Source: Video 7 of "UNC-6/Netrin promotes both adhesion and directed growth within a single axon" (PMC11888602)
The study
The authors film axons growing out in living, levamisole-anaesthetised L2 C. elegans larvae and test what the secreted cue UNC-6/Netrin, its receptor UNC-40/DCC and related genes do. Two places matter for the PDE neuron's axon: the ventral sublateral nerve cord (vSLNC) region and, further ventral, the ventral nerve cord (VNC).

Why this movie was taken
The animal is an unc-6(ev400) null mutant carrying Punc-4::unc-6, a UNC-6 fused to a transmembrane domain so that it cannot diffuse, expressed on motor neurons at the VNC. Single panel, greyscale: the membrane marker Plin-32::mCherry-PH, which labels PDE; the paper also marks PVD and the PDE sheath and socket glia in such images. UNC-6 itself is not visible. Spinning-disk confocal, one image every 3 min; printed clock 0 to 156 min. Scale bar 5 µm. Ventral is probably down (not labelled). A red circle in the last frame is an added mark that the paper does not explain.

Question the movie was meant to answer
How does the PDE axon behave during outgrowth when the only UNC-6 is tethered at the VNC?

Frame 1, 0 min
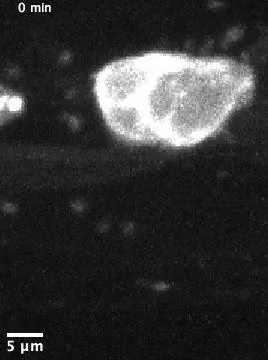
The postdeirid group of cells has formed, but PDE has not yet sent out a recognisable axon. The PH domain binds phosphoinositides in the plasma membrane, so mCherry-PH outlines three or more tightly packed cell bodies, brightest where neighbouring membranes abut. The cluster probably contains PDE with PVD and the sheath and socket glia, which arise from the same lineage in L2; I cannot tell from this frame which body is PDE.

PDE normally sends a single axon ventrally along the epidermis, past the vSLNC region to the VNC. There, UNC-6/Netrin is known to act through UNC-40/DCC, which can concentrate on one side of a neuron and organise actin-based protrusion. Whether the cue must diffuse to the neuron as a gradient, or can act only on contact, is harder to settle. This animal tests that: its only functional UNC-6 is anchored to motor neurons at the VNC, so PDE should meet it only if a protrusion reaches them.

At present the cluster's ventral border is smooth apart from a faint wisp at one end, which could be a fine protrusion. No process crosses the ventral territory; its scattered dim spots are not connected to the cluster and are probably background. Outgrowth can therefore be followed from its start.

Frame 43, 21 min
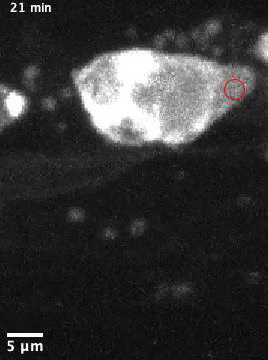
The postdeirid cells are remodelling their surfaces, but PDE still shows no ventral axon. The large body at one end of the cluster puts out short, changing protrusions, with a flap and a small ventral spike at 6 min and small prongs at 9 min. By 12 to 15 min they have given way to a smooth taper, which is a dim, blunt extension by 21 min. The opposite end also becomes pointed, so the cluster lengthens from about 22 to 25 µm along its long axis, mostly late in the interval.

Such brief protrusions probably reflect actin-driven probing, and the ventral spike makes it likelier that the earlier wisp was one too. The broad extension could instead be a glial or PVD cell spreading; an added circle lies on it but does not identify it. No protrusion approaches the VNC, so PDE has probably not contacted tethered UNC-6. Twenty-one minutes without an axon could also simply mean that outgrowth has not yet begun.

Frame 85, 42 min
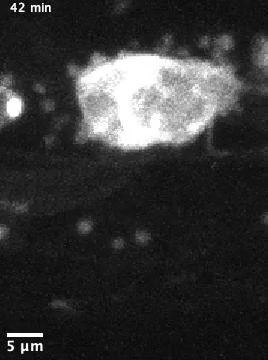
One postdeirid cell, possibly PDE, now puts out a thin ventral process, the first candidate for an axon. Absent at 36 min, by 42 min it drops about 4 µm from the ventral border near the tapered end, then bends sharply and runs about 3 µm along the body axis. That speed and thinness suggest a filopodium or very early neurite, though it could have come into focus, and PVD also sends an axon ventrally. A ventral spike at 27 min, gone by 30 min, shows that probing began earlier.

The process stops far short of the presumed VNC, so it probably formed without touching tethered UNC-6. Initiation may therefore rely on intrinsic UNC-40-driven protrusion or another cue, such as SLT-1. The bend follows a faint longitudinal line just below the cell bodies, where the process may be tracking a local surface rather than continuing ventrally. That line is probably too close to be the vSLNC: in the study's wild-type movie the PDE axon spreads lengthwise, presumably at the vSLNC, about 9 µm below the cluster.

Meanwhile the opposite, pointed end has become blunt and fringed with short protrusions, so surface activity is not confined to the ventral side.

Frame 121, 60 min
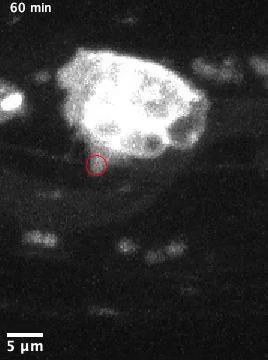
The thin ventral process does not mature into an axon: it is gone by 45 min, leaving at most a short spike near its base at 48 min. It was therefore probably an exploratory filopodium, not the early neurite I considered, although it may simply have left focus.

Protrusion now favours the opposite end of the ventral border. A dim, broad lobe appears there by 54 min, advances about 2 µm by 57 min as a fan some 7 µm wide, then narrows and draws back by less than 1 µm by 60 min. This resembles a lamellipodial growth cone, and the added circle follows its tip, but it could be a spreading glial or PVD cell. If it belongs to PDE, its protrusive site is still shifting, possibly because UNC-40 activity has not settled without diffusible UNC-6. The lobe remains far from the presumed VNC, so contact with tethered UNC-6 is unlikely.

The cluster also shortens and deepens while dark-centred, membrane-bounded compartments emerge ventrally. Small cells could be rearranging, but unattached ventral specks also drift 1 to 2 µm farther ventrally, while a neighbouring lateral cell does not, so the animal rolling slightly is at least as likely.

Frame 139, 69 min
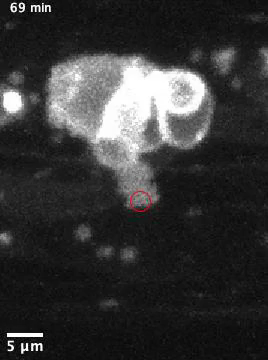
PDE probably now begins real axon outgrowth: the ventral lobe regrows from the site where it drew back by 60 min, as a broad protrusion. Its tip advances fast at first, roughly 3 µm by 63 min, then only about 1 µm per frame. The shape keeps changing, from a tongue at 63 min to a narrow neck with a side prong near the base at 66 min, then a blunt column about 5 µm wide. Such reshaping fits an actin-driven growth cone, and the circle keeps following its leading end. The dark-centred swelling at its base could instead be a small cell body moving out.

The tip remains well short of the presumed VNC, so ventral growth here seems not to need visible contact with tethered UNC-6. SLT-1, intrinsic UNC-40 activity or filopodia too fine to see could supply direction.

Several membrane-bounded cell bodies now stand out sharply: a large dim cell, a bright-rimmed pear-shaped cell directly above the new process, and smaller compartments beside it. Their appearance within a few minutes fits a roll or focus shift better than cells rearranging, and such a shift may also inflate the first advance.

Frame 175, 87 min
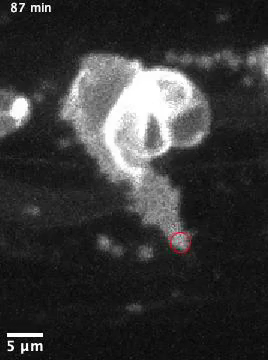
The presumptive PDE axon now lengthens in bursts, changing between broad and thin forms as it grows. The lobe at 72 min becomes a thin, bent process by 75 min as its tip moves about 3 µm ventrally; after a pause, it straightens and gains roughly 2 µm more by 81 min. The tip then stalls while the shaft behind it widens, forming a sheet about 5 µm across with a narrow tip by 87 min. This suggests actin-driven protrusion is spread along the neurite rather than confined to its end, though a flat sheet turning or shifting in focus could look similar.

The stall, about 10 µm below the brightly outlined cell bodies, may mark arrival near the unlabelled vSLNC region: in the study's wild-type movie the axon also stops and spreads about 9 µm below the cluster. No protrusion visibly reaches the presumed VNC, so tethered UNC-6 still seems unnecessary for growth this far.

The shaft meets the narrow ventral pole of the bright-rimmed, pear-shaped cell, which is probably PDE; in the wild-type and unc-6 null movies the axon leaves the matching cell. The large dim cell overlaps the shaft's base and matches its brightness, but is probably a neighbour, and its far edge stays fringed with short protrusions. The swelling noted at 69 min does not persist, so it was probably not an emerging cell body.

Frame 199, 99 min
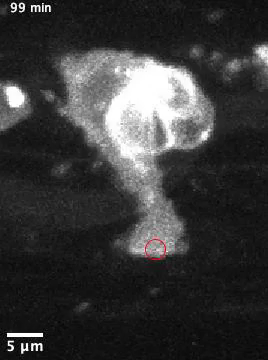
The presumptive PDE growth cone stops gaining ventral ground and spreads sideways, as if it has met a boundary. Its narrow tip at 87 min becomes a foot about 6 µm wide by 90 to 93 min, splays by 96 min, and is a flat-fronted fan some 8 µm across by 99 min. The front moves ventrally by only about 1 µm. Small specks at this level, present since before any axon grew, blend into the fan's edges, so its exact width is uncertain. Actin-driven protrusion therefore probably continues but is no longer aimed ventrally.

The level front could lie along the unlabelled vSLNC, with the fan adhering to that region. A mechanical edge, or too little ventral cue beyond it, would also fit: tethered UNC-6 is presumably still out of reach.

The sheet-like shaft thins near its base by 93 min, then widens there, leaving a waist by 99 min. Broadening thus now concentrates at the tip without leaving a settled shaft. The large dim neighbouring cell is still fringed at 93 min, so membrane activity in the cluster is not confined to the growth cone.

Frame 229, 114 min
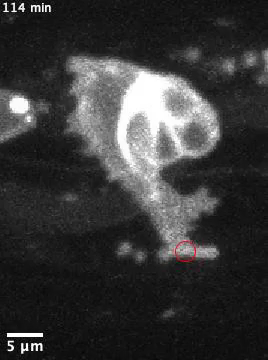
The presumptive PDE growth cone stays at the same ventral limit for another 15 min and redirects its protrusion along the body axis. Its fan sharpens by 102 min into a level foot about 10 µm across with a long side arm, contracts to a narrower, ragged front by 108 to 111 min, then spreads again by 114 min as a straight, thin bar about 8 µm long. Such repeated lateral extension along one line strengthens the case for a longitudinal substrate, probably the vSLNC, though a mechanical barrier still fits. The isolated specks on the same line were there before the axon grew, so they are not remnants of the fan; they may be granules or part of another structure at that level.

Protrusion also spreads back along the shaft: it widens into a sheet by 108 min, and a side lobe seen at 111 min points laterally by 114 min. UNC-40-dependent actin assembly is probably not confined to the ventral tip, as might be expected if tethered UNC-6 is still out of reach. No protrusion visibly crosses toward the presumed VNC.

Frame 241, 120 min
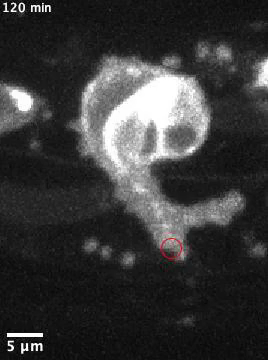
The presumptive PDE axon now puts its growth into a lateral branch from the shaft while its ventral front collapses. The bar along the presumed vSLNC is gone by 117 min, leaving a ragged end that becomes a narrow, blunt tip by 120 min with almost no ventral gain. Over the same 6 min the side lobe lengthens from about 5 to 8 µm, first as a thin, pointed process with a ventral prong, then as a thick club. Protrusion may be competing for shared membrane and actin regulators between two sites, with tethered UNC-6 too distant to favour the ventral one.

The large dim neighbouring cell keeps its far edge until 117 min, then loses its pointed corner and rounds up by 120 min. One compartment of the cluster disappears at the same moment, so rotation or a shift in focus probably explains much of this; as a separate cell, it is unlikely to be feeding membrane to the branch.

The isolated specks stay on the vSLNC-like line after the bar withdraws, as expected for a structure independent of the axon.

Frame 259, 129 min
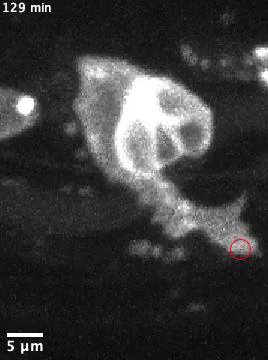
The presumptive PDE axon switches its leading edge: the side branch becomes the new growth cone while the original ventral tip withdraws. That tip sharpens at 123 min without losing much ground, then retreats about 3 µm by 129 min to a blunt bump. The branch broadens, forks by 126 min into a ventral prong and an opposite spike, and fills out into a fan whose ventral corner descends some 4 µm. This opposite timing supports competition for actin regulators or membrane. The circle also moves to the branch at 123 min, so it probably marks the leading protrusion.

The new front reaches nearly the level where the first stopped, which favours a shared boundary, probably the vSLNC. No protrusion visibly reaches the presumed VNC. Branch and old tip remain joined by one sheet of membrane with a notch between them, so they may be competing lobes of a single growth cone rather than separate attempts at outgrowth. Weak residual guidance could still have turned the branch ventrally.

The large dim neighbouring cell regrows a pointed far corner by 126 min, and the vanished compartment returns; both changes were therefore probably due largely to a focus shift or rotation.

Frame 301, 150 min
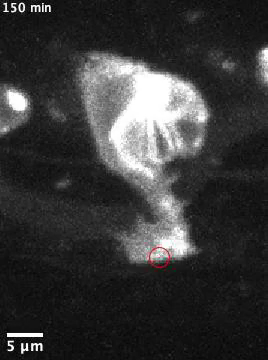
The presumptive PDE growth cone again fails to pass its ventral limit and instead shifts its protrusion from one direction along the body axis to the other. The branch's fan narrows by 135 min to a foot trailing a long, thin arm. An opposing arm then makes an inverted T, about 15 µm across by 141 min. The first arm withdraws to a short point by 150 min while the opposite side grows several µm and thickens into a lamella. The leading edge gains only about 1 µm ventrally.

Actin assembly is therefore probably still vigorous but lacks a stable axis, as expected if UNC-6 tethered at the VNC stays out of reach. The flat front fits tracking along the vSLNC, though a mechanical barrier remains possible.

The gap between the old tip and the branch closes by 135 min, which strengthens the view that they were lobes of one protrusive sheet.

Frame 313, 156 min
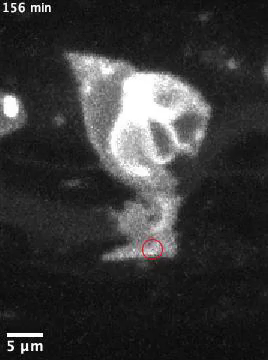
The presumptive PDE growth cone ends the movie still reshaping itself at its ventral limit. The lamella present at 150 min breaks down by 153 min into hooked prongs around a gap, so it was a transient sheet rather than a step toward a stable axon. By 156 min membrane fills much of that gap as a side lobe, and a thin arm extends about 4 µm along the ventral front on the same side. The short opposite point has withdrawn, but the front makes no clear ventral advance.

This fast turnover suggests that actin assembly persists without a stable ventral axis. The large dim neighbouring cell also regrows a point about 2 µm long at its far corner; this is probably a separate cell's behaviour rather than misplaced PDE growth. No process visibly reaches the presumed VNC.

In this animal, VNC-tethered UNC-6 therefore does not support visible growth past this limit within 156 min, consistent with a need for diffusible UNC-6 or for UNC-6 near the limit itself. A similar dependence is known for other ventral axons: AVM and PVM are misguided as badly with membrane-anchored UNC-6 as in the unc-6 null (PMC11760026). One animal cannot exclude delayed growth, a mechanical barrier or inadequate tethered protein.

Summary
PDE normally sends one axon ventrally. UNC-6, acting through UNC-40/DCC, helps organise its actin-based protrusion. Here the only functional UNC-6 is anchored at the VNC, and mCherry-PH outlines the membranes of PDE and its neighbours. From 0 to 60 min the postdeirid cells made only brief protrusions, including a thin ventral process at 42 min that was gone by 45 min and a lobe that narrowed and drew back slightly by 60 min. From 63 min the presumptive PDE axon grew from that site in bursts, probably by actin-driven protrusion, coming within about 1 µm of its ventral limit by 81 min. It then spread into a fan (99 min), extended along the body axis (102 to 114 min), and formed a side branch (117 to 120 min) that took over as the leading edge by 129 min. Later arms and sheets came and went until 156 min, with almost no net ventral gain. The axon leaves the ventral pole of a bright-rimmed, pear-shaped cell, probably PDE, not the large dim cell beside it; no PDE-specific marker confirms this, but the axon leaves the matching cell in the study's wild-type and null movies.

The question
Partly. With UNC-6 tethered at the VNC, the presumptive PDE axon still emerges and grows ventrally, but it stops about 10 to 12 µm below the bright cell bodies and keeps reshaping there, mainly along the body axis. The frames at 60, 99, 120 and 156 min show this: the front lies at nearly the same level in the last three, and no process visibly continues toward the VNC. The limit is probably the vSLNC, which is unlabelled. In the study's wild-type movie the axon also spreads lengthwise about 9 µm below the cluster, but after some 40 to 50 min a new protrusion leaves that bar and covers most of the way to the VNC. In its unc-6 null movie the axon keeps spreading along the body axis short of the VNC, much as here. Tethered UNC-6 at the VNC therefore gave no visible rescue over roughly 70 min at the limit, longer than that wild-type pause. Single animals cannot exclude a partial effect or a longer delay.

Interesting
1. The growth cone's arms repeatedly run along one longitudinal line (102 to 114, 135 to 150 and 156 min), which also holds a row of specks present before the axon grew. It may adhere to a nerve or be stopped by a mechanical edge. I am fairly sure of the pattern, not of the cause. Labelling the vSLNC neurons and epidermal or muscle borders, then ablating the nerve, would separate these.

2. The side branch advances as the original tip collapses (117 to 129 min), which suggests competition for actin regulators or membrane. Confidence is low, because both may be lobes of one sheet and this happened once. Imaging UNC-40::GFP with an F-actin reporter would show whether they move between sites before the switch; locally activating Rac in one lobe would test whether the other retracts.

3. The large dim cell beside PDE has a fringed edge and repeatedly extends a point along the body axis; its rounding at 120 min is probably mostly a roll or focus shift. It could be a seam cell: after their divisions these cells put out small filopodia-like protrusions, then lamellipodia toward neighbouring seam cells (PMC8570498). A PVD or glial cell is also possible. Confidence is low. Seam- and PVD-specific markers would identify it, and volumetric imaging would show whether its shape really changes.

